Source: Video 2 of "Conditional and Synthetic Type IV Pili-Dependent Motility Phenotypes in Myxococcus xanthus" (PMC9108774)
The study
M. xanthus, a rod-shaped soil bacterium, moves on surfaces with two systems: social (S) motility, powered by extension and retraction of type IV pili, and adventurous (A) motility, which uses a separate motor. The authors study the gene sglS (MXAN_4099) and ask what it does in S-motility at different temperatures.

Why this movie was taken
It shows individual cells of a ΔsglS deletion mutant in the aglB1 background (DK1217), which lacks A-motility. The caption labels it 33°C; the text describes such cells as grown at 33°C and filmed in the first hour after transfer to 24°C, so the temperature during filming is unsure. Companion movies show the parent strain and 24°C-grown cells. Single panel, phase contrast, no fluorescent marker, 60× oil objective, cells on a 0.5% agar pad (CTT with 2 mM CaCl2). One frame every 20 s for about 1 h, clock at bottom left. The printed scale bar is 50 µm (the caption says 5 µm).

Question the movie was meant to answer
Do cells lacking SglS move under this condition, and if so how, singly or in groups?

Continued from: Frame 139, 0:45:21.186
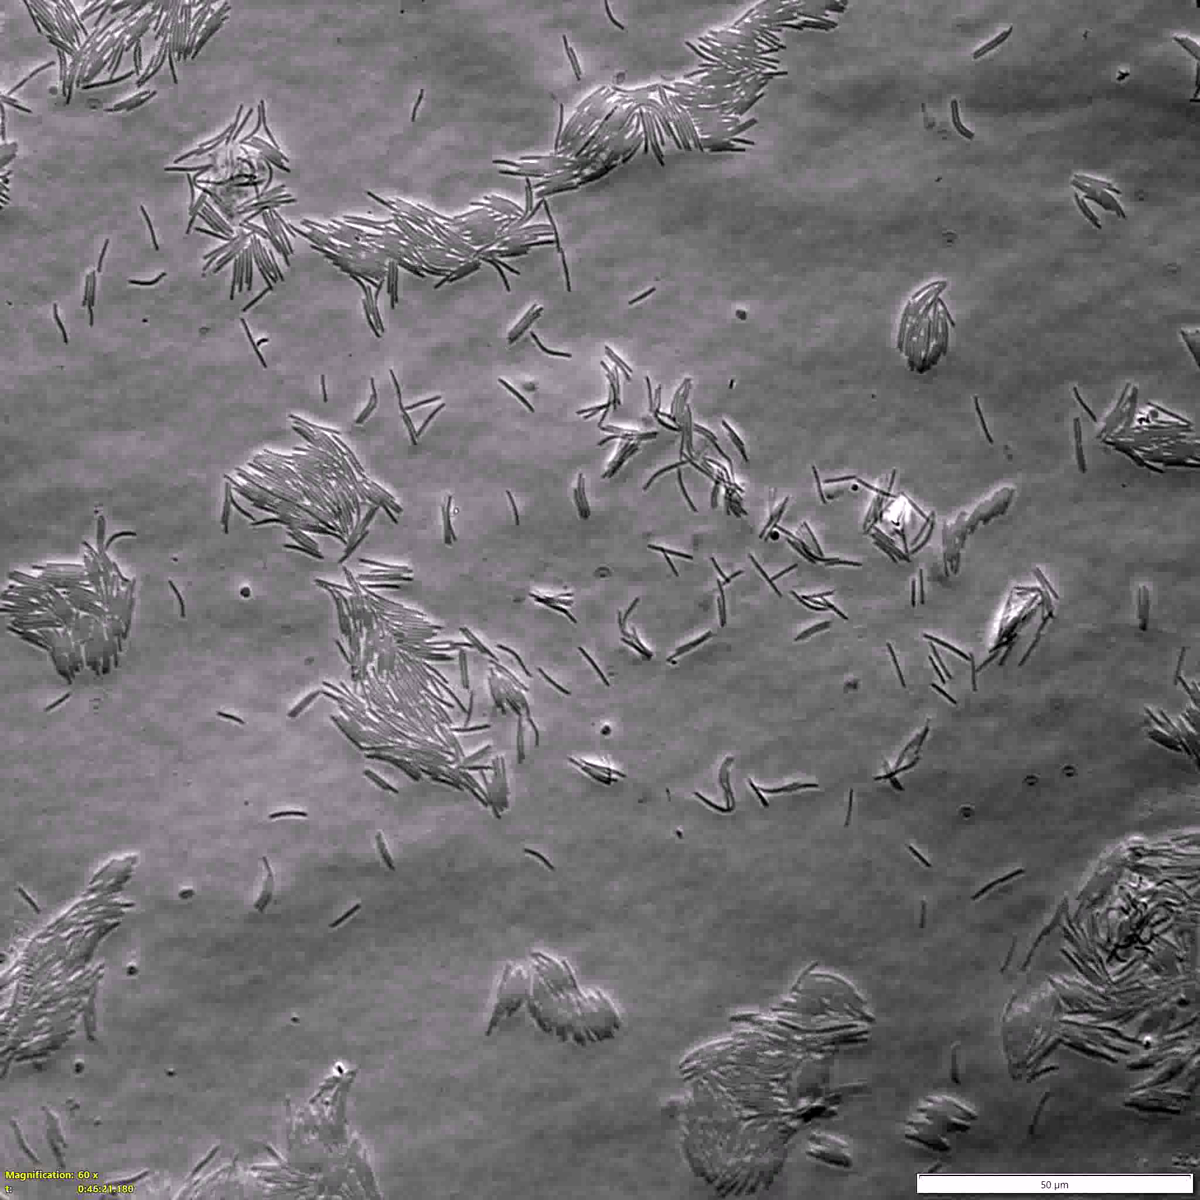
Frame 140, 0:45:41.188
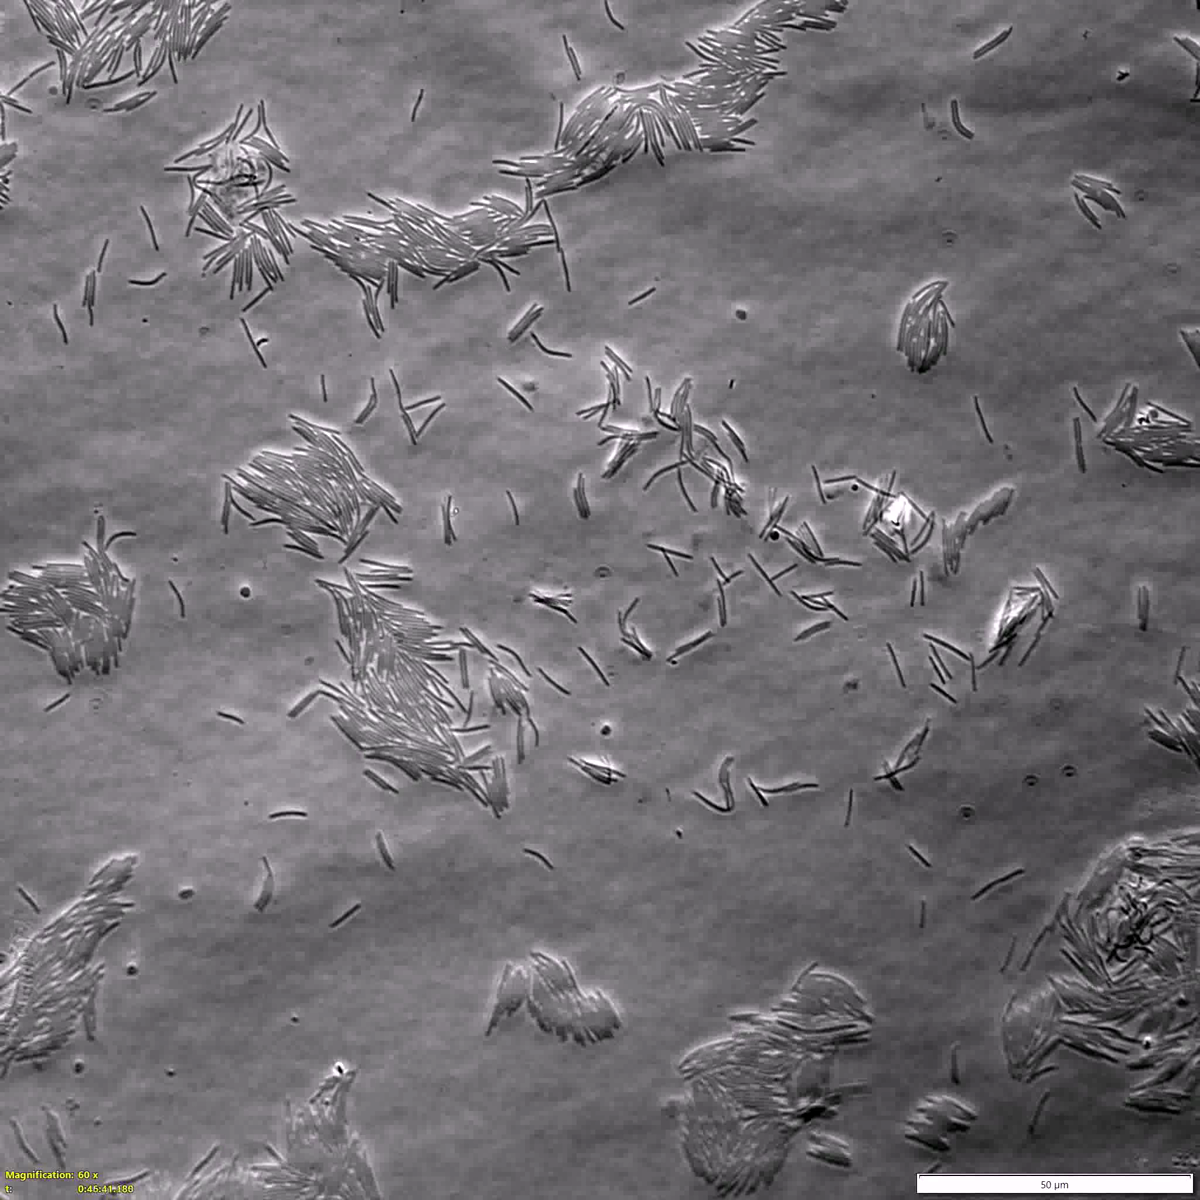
The ΔsglS cells barely move over these 20 seconds, which the frame's own clock puts at about 0:46:21 to 0:46:41. The two rafts that nearly touch end to end stay apart, with the same rods projecting, the V-shaped group above them keeps its angles, and the isolated rods around them hold their places. The rod sliding out of the small stack beside the loose raft shifts by only a fraction of a micrometre more. The background shading changes without carrying any cells along.

Cells under steady pilus traction could have moved a micrometre or more, so neither touching nor isolated cells show strong pulling here. The narrow gap between the rafts is informative. Rods from the lower raft now reach to within one to two micrometres of the upper one, well inside the several micrometres that pili reach in other work, yet they do not dash across. That could reflect few pili, failed or weak retraction or poor triggering by exopolysaccharide, and an interval this short could still hide a pause or a sub-micrometre tug.

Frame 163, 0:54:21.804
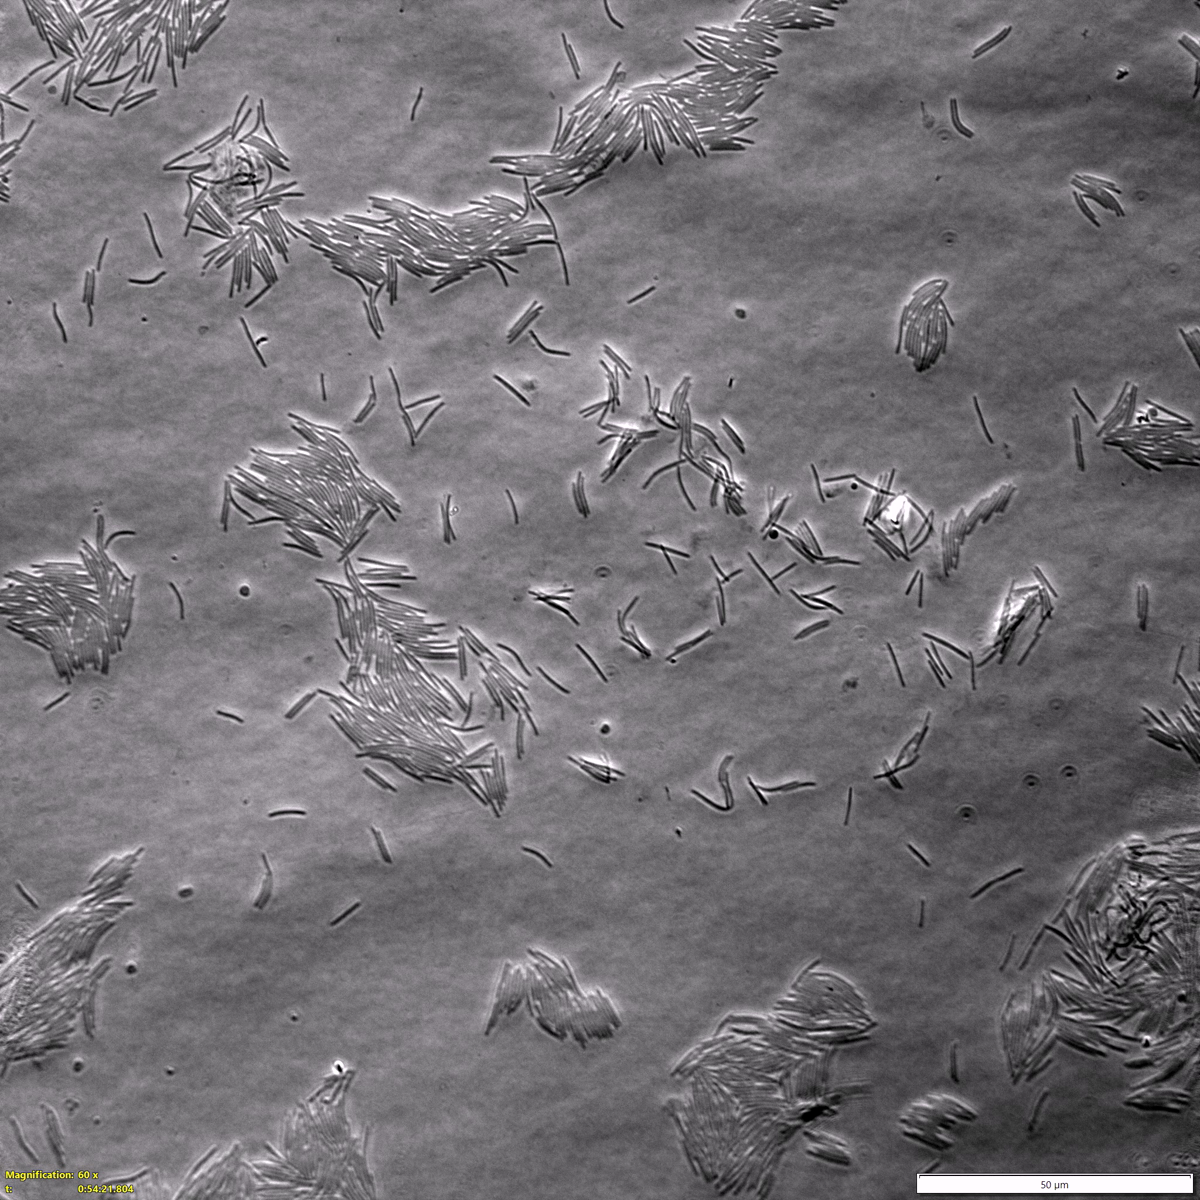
Several ΔsglS cells now slide by much of a cell length at the edges of groups, the clearest movement so far. In the small stack beside the loose raft at the field's edge, the emerging rod slides on by about 5 µm until it has cleared its partners. From about 0:51 a rod in a small bundle nearby slides about 4 µm out of it in under two minutes, then stops with its rear still in contact, and another rod emerges about 5 µm from the margin of the loose raft. Rods from the lower of the two end-to-end rafts bridge the gap by about 0:49, and others project from the tip of another raft and the flank of the long band.

The movement is not one-way. A rod at the phase-bright heap withdraws from the small group it was touching at about 0:49 and returns to it three to four minutes later. Rafts start to change at different times and speed up gradually, so a single settling event does not explain them. Weak pilus pulling between touching cells fits these axial, stop-and-go and reversing slides best; a thinning film may help free the cells. Most lone rods still move under a micrometre, so S-motility is weak and limited mainly to cells near others.

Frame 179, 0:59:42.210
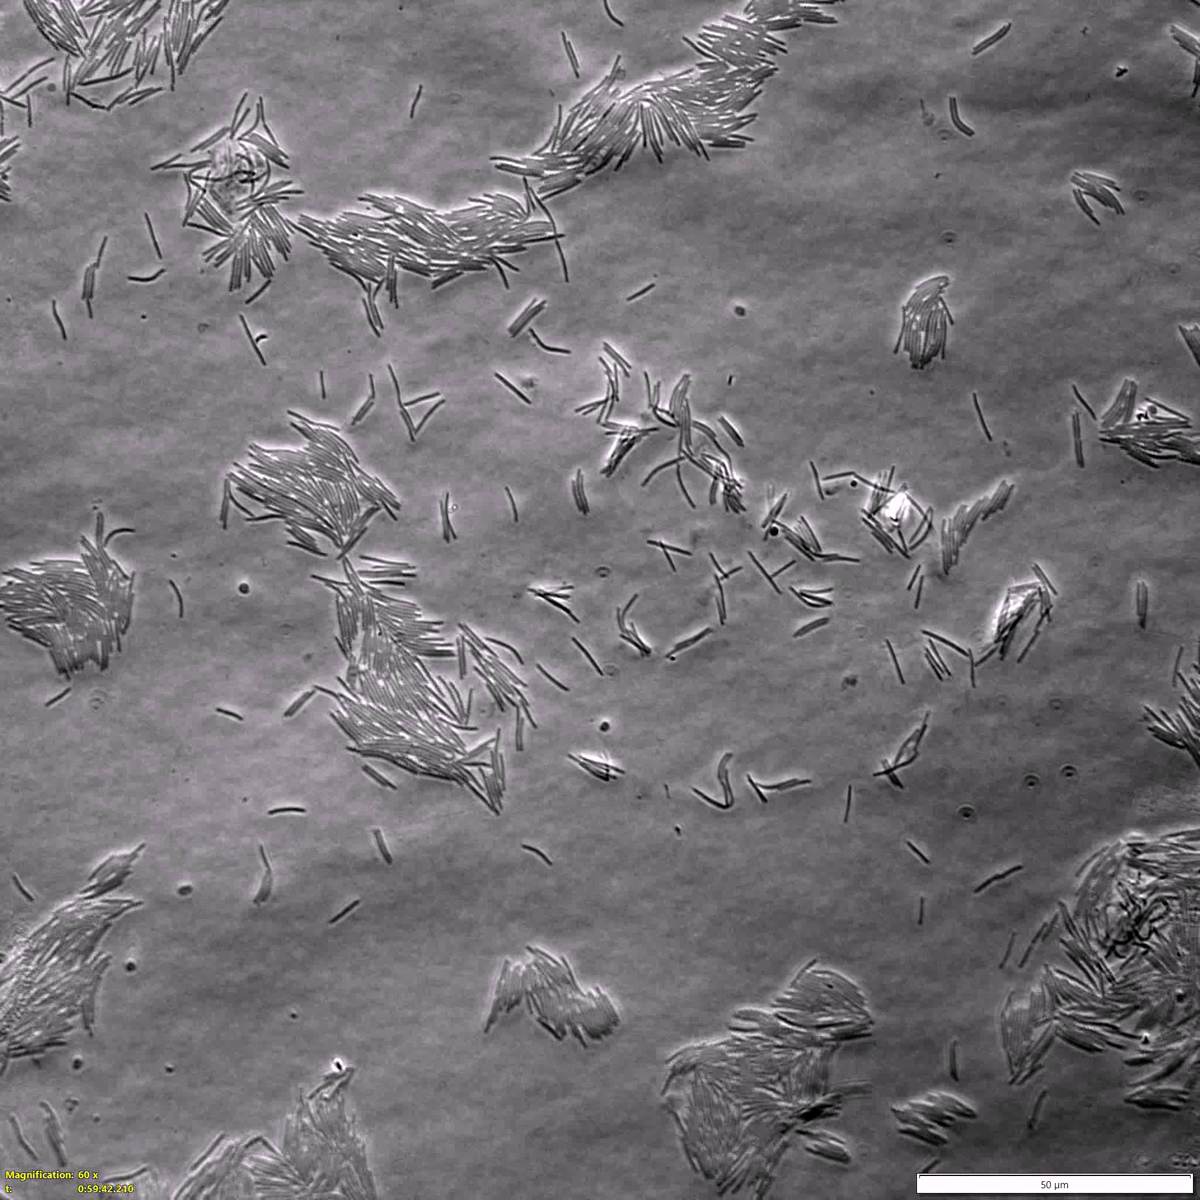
Two ΔsglS cells now leave their groups, the first clear departures of the hour. The rod emerging from the loose raft at the field's edge slides on along its axis at about 2 µm per minute, pulls free of the raft, crosses about 5 µm of open agar and stops at about 0:56:40 against a cell lying beyond. The rod hanging from the small bundle nearby sits for about four minutes, then slides a further 4 µm in two minutes, clears the bundle and comes to rest touching the same neighbour.

Both move lengthwise, over open agar and toward other cells, with long pauses, while cells around them stay put. Growth and relaxation cannot detach a rod and carry it across a gap, and film flow should carry its neighbours. Pulling by pili that catch a neighbouring cell or its exopolysaccharide is the best explanation, though no pilus is seen.

Raft margins also keep loosening: rods fan from several flanks, and a small cluster beside the large raft near the scale bar is more splayed. Lone rods still shift by under a micrometre. A few cells near others therefore keep some S-motility, but it is slow and intermittent, and no group migrates.

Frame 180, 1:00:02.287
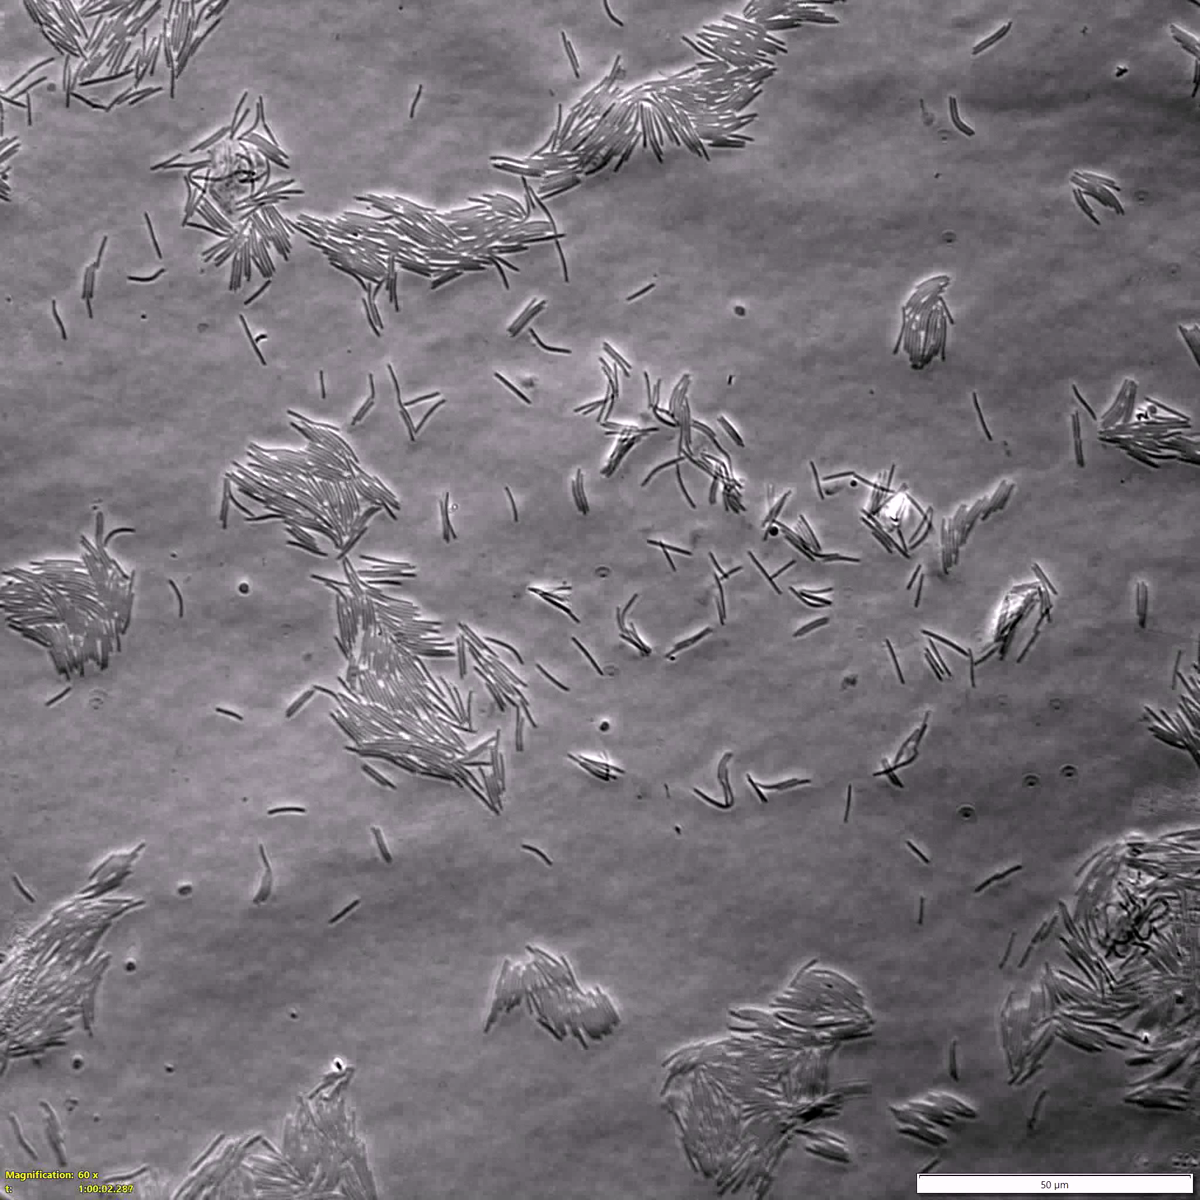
The ΔsglS cells do not visibly move over these last 20 seconds. The two end-to-end rafts keep the same narrow junction, the rods fanning from raft flanks hold their angles, and the V-shaped group and lone rods stay put while only the background shading varies. The two rods that left their groups rest against the neighbour they reached. The movement at group edges is thus stop-and-go rather than steady, though a sub-micrometre tug could be missed.

For the movie's question, cells lacking both SglS and A-motility mostly stay still under this condition. A few move by bursts of 2–10 µm, nearly always beside other cells, including out-and-back slides and two late departures, but no group travels. In the companion film of the parent strain under the same label, most cells change position within a minute, so this field is strongly impaired by comparison. SglS is therefore probably needed for effective pilus-driven movement here but not for every pull. The movie cannot show whether pilus assembly, retraction or exopolysaccharide triggering is weakened.

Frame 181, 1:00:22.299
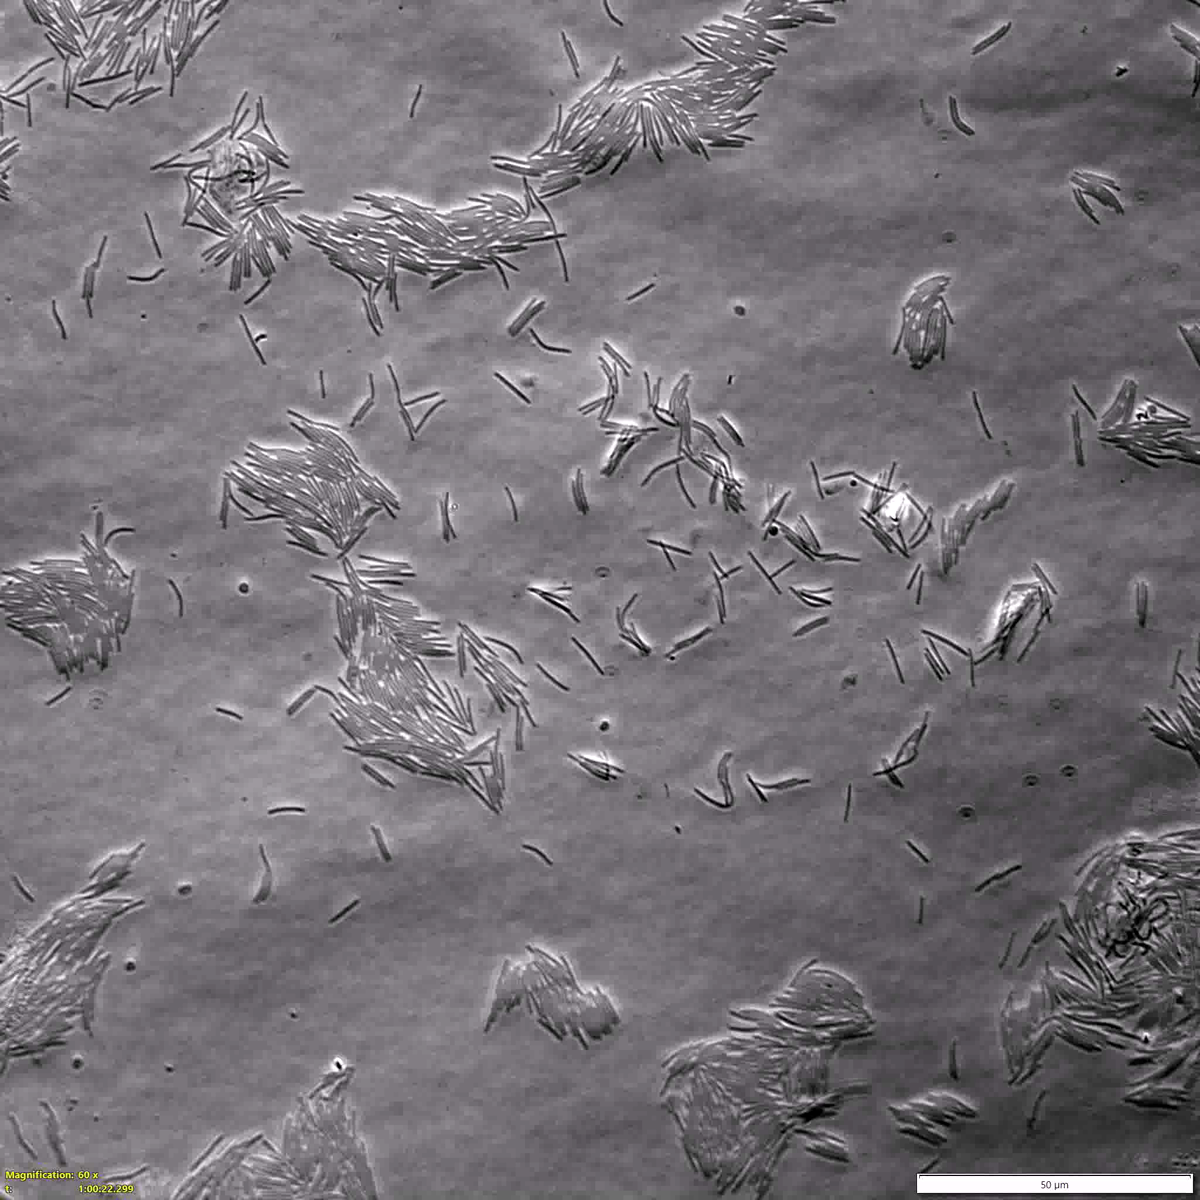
The ΔsglS cells do not visibly move over these 20 seconds, so the movie ends on a pause. Beside the large heaped raft near the scale bar, the lone rods and the two slanted cells off its flank keep their positions and angles. The raft's margin, whose cells had been rearranging, holds its outline, as does the curled group of touching rods in the open. The two rods that left their groups also stay against the neighbour they had reached.

A cell pulling steadily at S-motility speeds could have moved a micrometre or more, so the few cells that moved in the preceding minutes are resting, as expected if pulls are rare and brief rather than continuous; a sub-micrometre tug could be missed. This last interval adds little to an hour of near-stillness broken by short slides. It does not show whether weak pulling comes from few pili, poor retraction or poor triggering.

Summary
These *M. xanthus* cells lack the A-motility motor, so directed travel should depend on type IV pili, which pull a cell forward by retracting, best when cells touch. Without SglS, most lone rods moved under a micrometre in the hour, but a few cells moved in bursts along their own axis. A crossed pair slipped about 3 µm at 0:06, returned slowly and slipped again by 0:15, and one lone rod slid 4 µm by 0:23. A rod beside the phase-bright heap slid 3 µm toward a neighbour at 0:33 and then came back.

Raft margins changed little at first. Single rods slid in and out from about 0:20, and change in the rafts then rose gradually to the end. By 0:49 rods bridged the gap between two rafts, and the oval group and the long band had rearranged. Between 0:51 and 1:00 two rods slid 8–10 µm out of their groups and crossed open agar to a neighbour. Lone rods lengthened only by about 7%, so growth cannot explain these moves. No group migrated.

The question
The movie answers largely yes, but weakly: a few ΔsglS cells move, by brief stop-and-go slides with some reversals, mostly at the edges of groups or close to other cells, while the rest stay still. Over a minute, about three quarters of the rods here were found in place, against fewer than one in five in the companion parent film with the same label. In the companion films of 24°C-grown cells, mutant and parent both move freely, so the defect seems to depend on temperature history. In other work, sglS null mutants are reported to be temperature-sensitive for S-motility (PMC13584747). Each condition is one field, and this field is sparser than the others, which also lowers S-motility. The uncertain filming temperature still prevents a firm statement about 33°C itself.

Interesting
1. The moving cells behave as if pilus pulling is rare rather than lost: they slide lengthwise, pause, reverse and sometimes detach. In other work under a similar assay, pilA and pilT mutants showed no cell movement, while a ΔpilU mutant made rare, short moves in about 10% of cells (PMC13584747), so passive sliding alone is a weaker explanation. I am fairly sure of the movements, but only moderately sure that pili cause them. Labelled pili, or ΔsglS with ΔpilA filmed alongside, would test it.

2. Activity rises through the hour, mainly in rafts. Cells may be recovering slowly from the temperature shift, exopolysaccharide may build up, or a thinning film may free them. The rise is clear, the cause is a guess. Longer filming at a controlled temperature would separate these.

3. Most lone rods stay fixed even as the dark band sweeps over them, although the crossed pair's first slip came exactly as it passed. Adhesion may pin cells strongly enough to resist weak pulling, and some isolated slips may be passive. Dead rods mixed in as tracers, or agar of different wetness, would test this.

